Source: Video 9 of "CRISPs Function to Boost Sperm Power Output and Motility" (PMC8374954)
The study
The authors film sperm from the cauda epididymis of wild type mice and mice lacking Crisp1, Crisp2, Crisp4 or both Crisp1 and Crisp4. Sperm are stuck to glass by the head with the tail free to beat, and tail shape, beat frequency, amplitude and power dissipation are measured.

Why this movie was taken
It belongs to the experiments in which purified recombinant CRISP protein is added to sperm in the dish. This is a sperm from a Crisp1 wild type mouse exposed to 1 µM recombinant mouse CRISP1 in TYH medium. Dark-field microscopy, 20x objective, 25°C; no fluorescent marker, brightness is scattered light. Single panel, no printed labels, clock or scale bar. Stated acquisition is 400 frames per second; the file has 1000 frames but only about 500 are distinct, so the true frame interval is unsure. Standard field 166.4 × 166.4 µm (0.325 µm per pixel). Mouse sperm are about 110 µm long (mid-piece 24, principal piece 80, end piece about 6 µm).

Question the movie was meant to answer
How does the tail of a wild type sperm beat after exposure to recombinant CRISP1?

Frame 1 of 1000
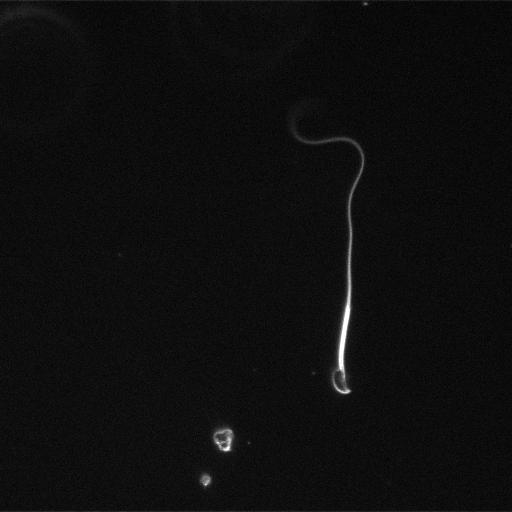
This is a single mouse sperm held to the glass by its hooked head, so the force its tail generates goes into bending the flagellum rather than swimming. Light scatters most strongly from the thick mid-piece, where mitochondria wrap the axoneme and outer dense fibres. The thinner principal piece, stiffened by the fibrous sheath, continues toward the tip. In sperm generally, axonemal dyneins burn ATP to slide neighbouring microtubule doublets. Alternating activity on opposite sides of the axoneme turns that sliding into bends that travel tipward, while calcium and cAMP tune their shape and rate.

CRISP1 is secreted by the epididymis and coats maturing sperm, and in other work it inhibits the calcium channels CatSper and TRPM8. This wild type cell should already carry its own CRISP1, so the experiment asks what extra protein does to the beat.

At this instant the mid-piece and proximal principal piece are nearly straight, while the distal tail holds an S of opposing bends, the nearer bulging toward the side the hook points to. That fits bends moving outward and sharpening where the tail is more flexible, though one frame cannot show movement. The tip's fading probably reflects thinning and some departure from the focal plane.

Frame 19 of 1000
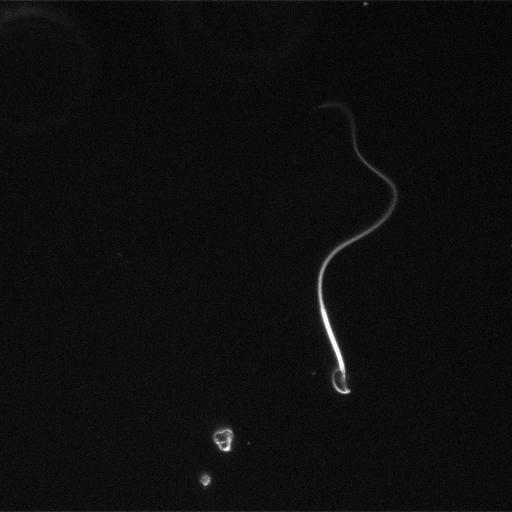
The sperm is starting a new bend at the base of its flagellum while earlier bends run off toward the tip, which confirms the tipward propagation suggested earlier. The old hook-side bulge shifts into the terminal loop, and the opposite bend behind it follows. A new hook-side bulge, first barely visible in the principal piece, grows several-fold.

The mid-piece moves little at first, then swings quickly away from the hook side. As it does, the proximal principal piece curves strongly, concave toward the hook side. The head does not turn, so the base pivots against a fixed anchor. Dynein activity has probably switched to the opposite side of the axoneme, with accumulated strain helping trigger the reversal.

Energy is clearly available, and added CRISP1 has not abolished bend initiation or propagation in this cell. Without an untreated comparison, its effect on amplitude or frequency cannot be judged. The uncertain frame interval also prevents a firm beat rate.

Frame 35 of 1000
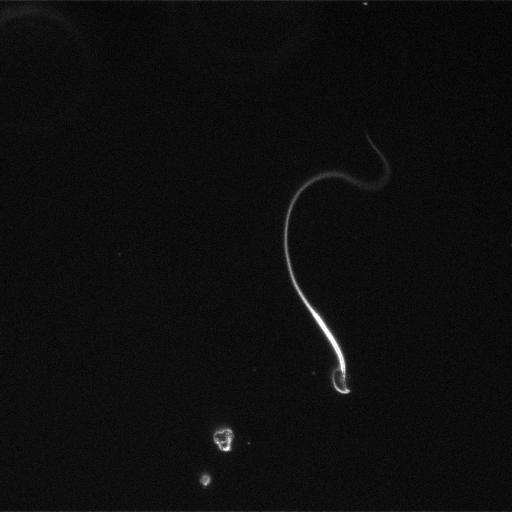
The sperm is carrying one large bend, concave toward the hook side, out of the proximal principal piece while it continues to grow. The bend's outermost point moves tipward and about 10 µm further from the hook side, and the arc broadens. The hook-side bulge ahead of it tightens into a sharp turn, and the terminal curl runs out and opens, drawing the tail closer to the head. Progress looks fairly steady; the uneven steps probably reflect repeated frames.

The mid-piece keeps swinging away from the hook, but it now curves the opposite way near the neck. This is probably the start of the next reverse bend, although the fixed head may also force some curvature there. Dyneins further along the principal piece are likely still sliding doublets to enlarge the travelling bend, probably helped by ATP from glycolytic enzymes on the fibrous sheath.

Under added CRISP1 the flagellum still makes a broad bend. Whether the beat is lopsided must await the return swing.

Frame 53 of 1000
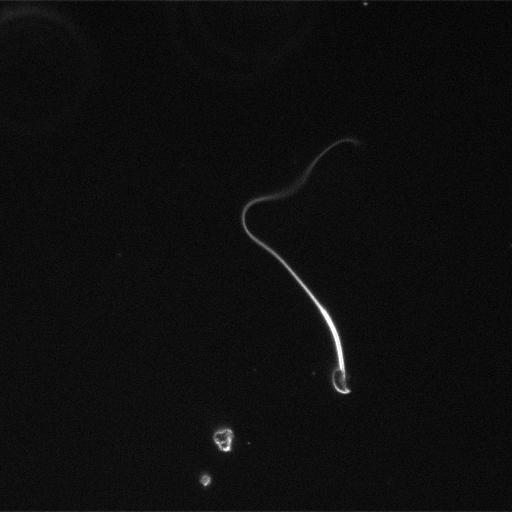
The sperm is splitting its broad bend in two. The arc first flattens, and then a small reverse bend appears partway along the principal piece, about 60 µm from the neck. One part becomes a tight bend whose outermost point ends about 14 µm further from the hook side, while the other runs toward the tip. The reverse bend does not come from the base, but once formed it travels about 20 µm tipward with its neighbours. That favours a wave started locally, perhaps where dyneins on the opposite side of the axoneme take over. Elastic recoil, or twisting out of the plane, could contribute; the blurred segment beyond the tight bend fits some departure from focus.

The mid-piece meanwhile spreads its reverse curve from the neck, supporting the earlier idea that the next bend was starting there. It bows toward the hook side and has begun to drift back that way. The older terminal turn has run off the tip.

Exposed to CRISP1, this cell makes a more complex wave than one bend simply sliding tipward, but the split cannot be credited to the protein without untreated sperm.

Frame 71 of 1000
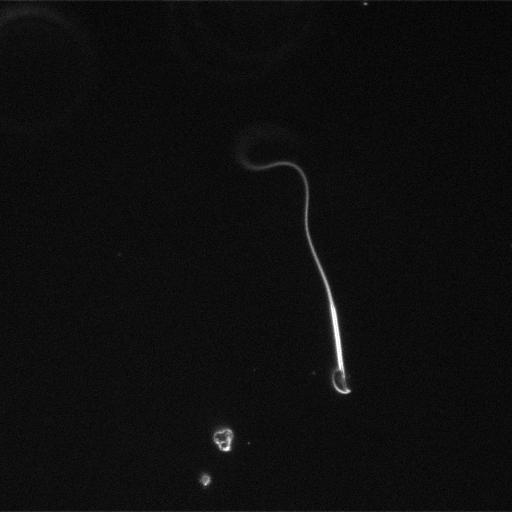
The sperm is making its return swing. The middle of the principal piece moves roughly 20 µm back toward the hook side, and a hook-side bulge, faint before, sharpens there while travelling about 20 µm tipward. Its growth in transit suggests that dyneins along the principal piece, on the side opposite those behind the last bend, are adding to the sliding. The tight bend ahead runs on to become the terminal loop.

The mid-piece straightens as its curve passes into the proximal principal piece. A shallow opposite bend now separates this from the sharper bulge, so the distal bulge is not simply the basal bend arriving. The extra reverse bend seen earlier runs on tipward as it weakens and is lost near the tip. That fits a travelling wave better than recoil in place, though the blur there leaves room for twist.

The terminal loop blurs after the tip was briefly sharp, so the distal tail probably leaves the focal plane. With CRISP1 present, this cell reverses its bending, but the base still leans away from the hook, so symmetry remains open.

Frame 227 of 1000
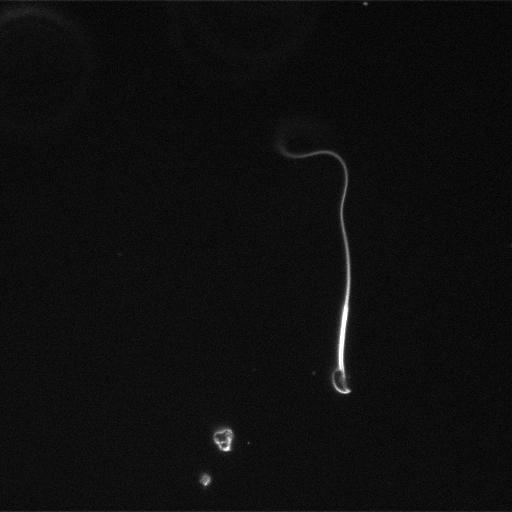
The sperm is sustaining its beat, with no stall or weakening. The base swings away from the hook side twice, near frames 100 and 180, so this cycle lasts about 80 file frames. That would be about 5 Hz, or about 10 Hz if half the frames are repeats.

The full cycle now answers the symmetry question: the mid-piece crosses less than 10° to the hook side, then swings more than 20° away from it, roughly twice as fast as it returns. Each fast swing launches the main bend, concave toward the hook side. Tethered, untreated mouse sperm have a similar uneven mean shape (PMC8159377), so the bias need not come from CRISP1. One set of dyneins may bend the base more strongly, or attachment angle may set it.

The distal tail works faster than the base. Bends concave toward the hook side pass mid-principal piece about every 20 to 25 frames, several per basal swing. Most sharpen only beyond 40 to 50 µm from the neck and then run to the tip. The small extra bends are therefore a repeated distal rhythm, probably from local dynein switching, rather than passive recoil.

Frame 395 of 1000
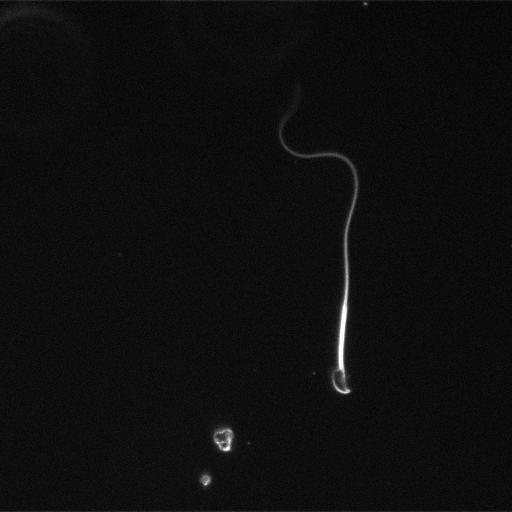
The sperm keeps up its beat, but one basal cycle becomes much longer. After swinging away from the hook side near frame 245, the mid-piece stays 20 to 30° away for about 50 frames instead of turning back. It then comes only to upright before swinging away again near frame 343, a cycle of about 98 frames; the next takes about 70. Extra CRISP1 has not shut down the motor or its energy supply, and the head stays anchored.

The distal tail does not wait. While the base is held over, two tight bends concave toward the hook side run out one after the other, the second reaching about 34 µm from the hook side, against about 23 µm in the following beat. Basal reversal was therefore delayed while distal bending and propagation went on. Dyneins at the base probably failed to switch on time, perhaps through local calcium or strain, which the movie does not report.

The following main bend splits too, and its tighter part runs about 40 µm tipward with a small reverse bend ahead of it. This favours a propagating wave over passive recoil, although blurred stretches leave room for twist. Without untreated sperm, none of this can be tied to CRISP1.

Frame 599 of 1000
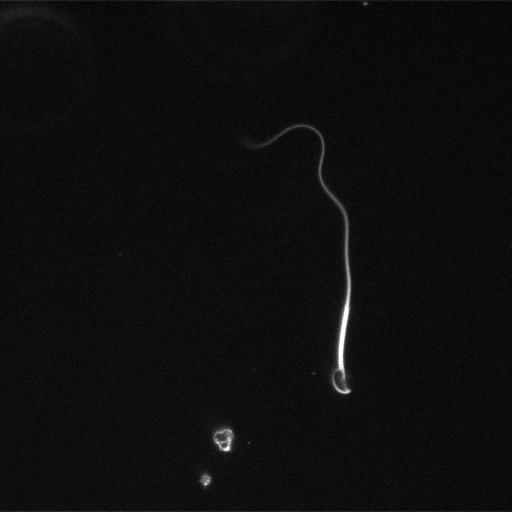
The sperm is still beating at full strength, so its dyneins and ATP supply have held up under added CRISP1. In the latest beat the base swings away from the hook side in about 20 file frames and takes roughly twice as long to return. The main bend runs about 50 µm tipward at a fairly even pace, tightening until its curl reaches the tip and passing about 32 µm from the hook side. This fits continued dynein sliding along the principal piece.

A small bend bulging away from the hook forms partway along the principal piece, behind the main bend. The beat opens with a similar one already travelling tipward, so it recurs and propagates. It starts with no matching swing of the mid-piece, so local dynein switching is probably involved, though fixing the head could alter how bends form.

The basal cycles are uneven: about 58, 66 and then 78 file frames. The longer ones follow deeper leans away from the hook side, so base timing and base amplitude may be linked, perhaps because a larger bend takes longer to reverse. The base bias persists, but without untreated sperm it cannot be attributed to CRISP1.

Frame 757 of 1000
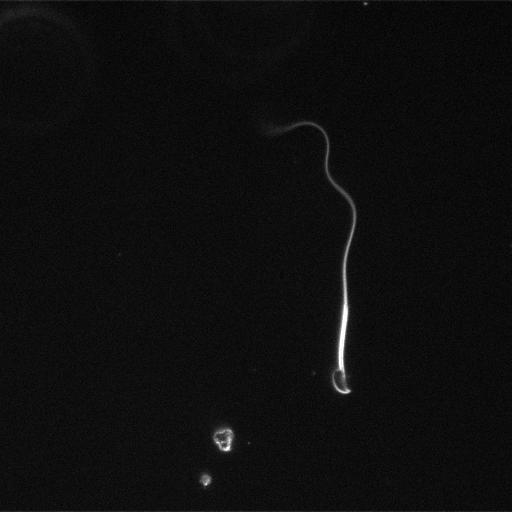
The sperm is still beating, and nothing suggests that its motor or ATP supply is failing under added CRISP1. In the last swing the mid-piece moves away from the hook side in about 20 file frames and takes about twice as long to return. The main bend travels roughly 50 µm tipward and sharpens, consistent with sustained dynein-driven sliding.

The small extra bends recur. Ahead of the main bend, several ripples move along the distal principal piece, then fade toward the tip as the larger bend closes on them. Another bend, bulging away from the hook, appears behind it partway along the tail without a matching basal swing. Local dynein switching remains likely, with twist or fixed-head mechanics possible contributors.

The tail closely resembles its state 158 frames earlier, two cycles back, so the base is now cycling in about 80 file frames, roughly 5 Hz, or 10 Hz if half are repeats. These beats are slower than those just before, and the base again leans about 30° away from the hook side. Variation of this kind has come and gone already, so it need not be a progressive slowing or an effect of CRISP1.

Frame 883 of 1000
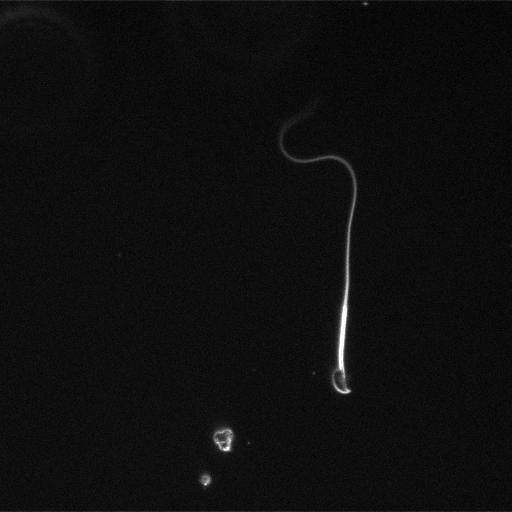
The sperm keeps the same basal bias under added CRISP1 but now beats faster and with a smaller swing. The basal cycle has shortened to about 60 file frames, and the mid-piece leans only about 21° away from the hook side, against about 30° in the slower beats before. It takes about 25 frames to swing away and nearly 40 to return just past upright. Ahead of it, the main bend travels about 40 µm tipward, tightening and reaching a little over 20 µm from the hook side.

The hook-side bend starts from only a slight basal lean, then enlarges along the principal piece as the mid-piece swings the opposite way. Local dyneins are probably adding sliding there. The fast basal swing could also shear the doublets and force an opposite distal curve, a passive "counterbend" known from other flagella.

Shorter cycles again go with a shallower base swing. The cell is therefore not slowing progressively or running down; the base seems to shift between deeper, slower beats and shallower, quicker ones. Whether CRISP1 alters that variation needs untreated sperm.

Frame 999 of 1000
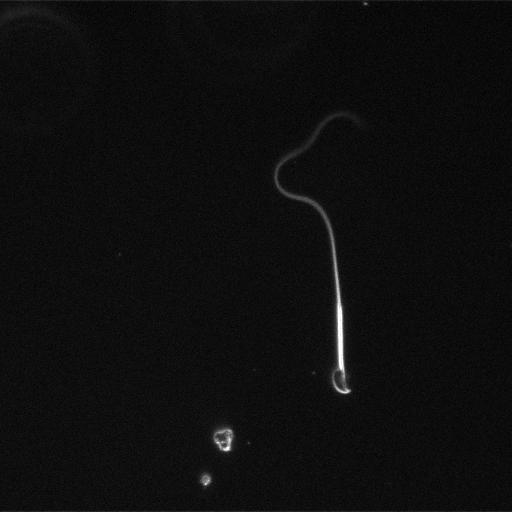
The sperm ends the movie still beating vigorously, with no visible decline under added CRISP1. Its mid-piece leans slightly toward the hook, then swings away within about 20 frames. During that swing the hook-side bend grows sharply before running to the tip as a curl. This timing again fits a passive counterbend, with distal dyneins probably adding force.

The broad main bend then splits, leaving a tight turn about 20 µm from the hook side and a small reverse bend ahead of it. The mid-piece looks much as it did 70 frames earlier, but that earlier bend was broader and further along. The last two basal cycles are nearly equal, about 62 to 64 frames, so the difference lies in the distal tail, where local dynein switching or twist could reshape the wave.

The return has two stages. The mid-piece comes back nearly upright within about 20 frames, and in the previous beat it then lingered there before crossing to the hook side. CRISP1-treated wild type sperm can thus sustain a lopsided, propagating beat, but one cell without a control cannot show what CRISP1 changed.

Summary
This flagellum turns ATP into bends through dynein-driven sliding of microtubule doublets. Because the head is fixed, bending replaces swimming.

The mid-piece repeatedly swings away from the hook side. The main bend, concave toward the hook side, then grows along the principal piece and leaves as a curl at the tip. Extra bends sharpen beyond about 40 to 50 µm from the neck, or split from the main one (frames 53, 757 and 999), and run tipward.

The base makes 14 away-swings between frames 10 and 961, on average 73 file frames apart: about 5.5 Hz at 400 file frames per second, or 11 Hz if half the frames are repeats. Spacing ranges from 58 to 98 frames, the longest cycles starting near frames 11 and 245. In the second, the base was held over and came back only to upright near frame 335 before swinging away again. Bends concave toward the hook side pass 75 µm from the neck about every 21 frames, three to four per basal cycle.

The main bend reaches 22 to 34 µm from the hook side, varying from beat to beat, although beating never stops.

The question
The movie answers this partly. After exposure to recombinant CRISP1, this wild type sperm still makes sustained, tipward-travelling bends. The beat is lopsided at the base: the mid-piece leans up to about 32° away from the hook but never more than about 10° toward it. Timing is uneven, with a slow base and a faster distal tail.

The movie cannot show whether CRISP1 changed frequency, amplitude, symmetry or power dissipation, because it has no before-treatment recording of this cell. Other recordings of the study advise caution. An untreated wild type sperm from the Crisp1/4 line (Video 4) also has a slow base, about 80 file frames, with quicker distal ripples. Untreated Crisp1 and Crisp4 wild type sperm (Videos 1 and 3) mostly send one bend pair per base cycle, about 37 file frames. The slow-base, fast-tail pattern therefore does not require added CRISP1. The frame interval is not settled by these files: their stated frequencies are nearly equal while their periods in file frames differ about twofold.

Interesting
First, the length of a basal cycle goes with how far the base leans away: leans of about 30° belong to cycles of about 80 to 98 frames, and leans of about 21° to cycles of about 60 to 70 (13 cycles, correlation about 0.86). Measured from a 5° lean, the base spends 26 to 76 frames away but only 22 to 38 on the other side, so the away phase supplies most of the variation. Reversal may depend on a fluctuating dynein-switching threshold, perhaps set by calcium. I am confident of the pattern, not of the cause. Calcium imaging with uniquely timed frames, with and without CRISP1, would test it.

Second, the distal principal piece bends three to four times for each basal swing, and it kept sending bends while the base was held over. This suggests a partly independent distal oscillator, probably local dynein switching. Passive counterbending could add to the hook-side bend that grows as the base swings away, and twist could contribute. I am confident that the extra bends are real and travel. Three-dimensional tracking, and bending the base of dynein-inhibited sperm, would separate these causes.

Third, the tail's mean shape leans away from the hook at the base and curves toward the hook side in the principal piece. Tethered, untreated wild type mouse sperm have a mean shape concave away from the hook in the mid-piece and toward it in the principal piece (PMC8159377), so much of this bias may be intrinsic. Calcium release from stores near the neck can shift bending in other work, but the link here is speculative, and attachment angle sets what counts as upright. Comparing many attachment angles and free-swimming sperm, with store release blocked, would test it.

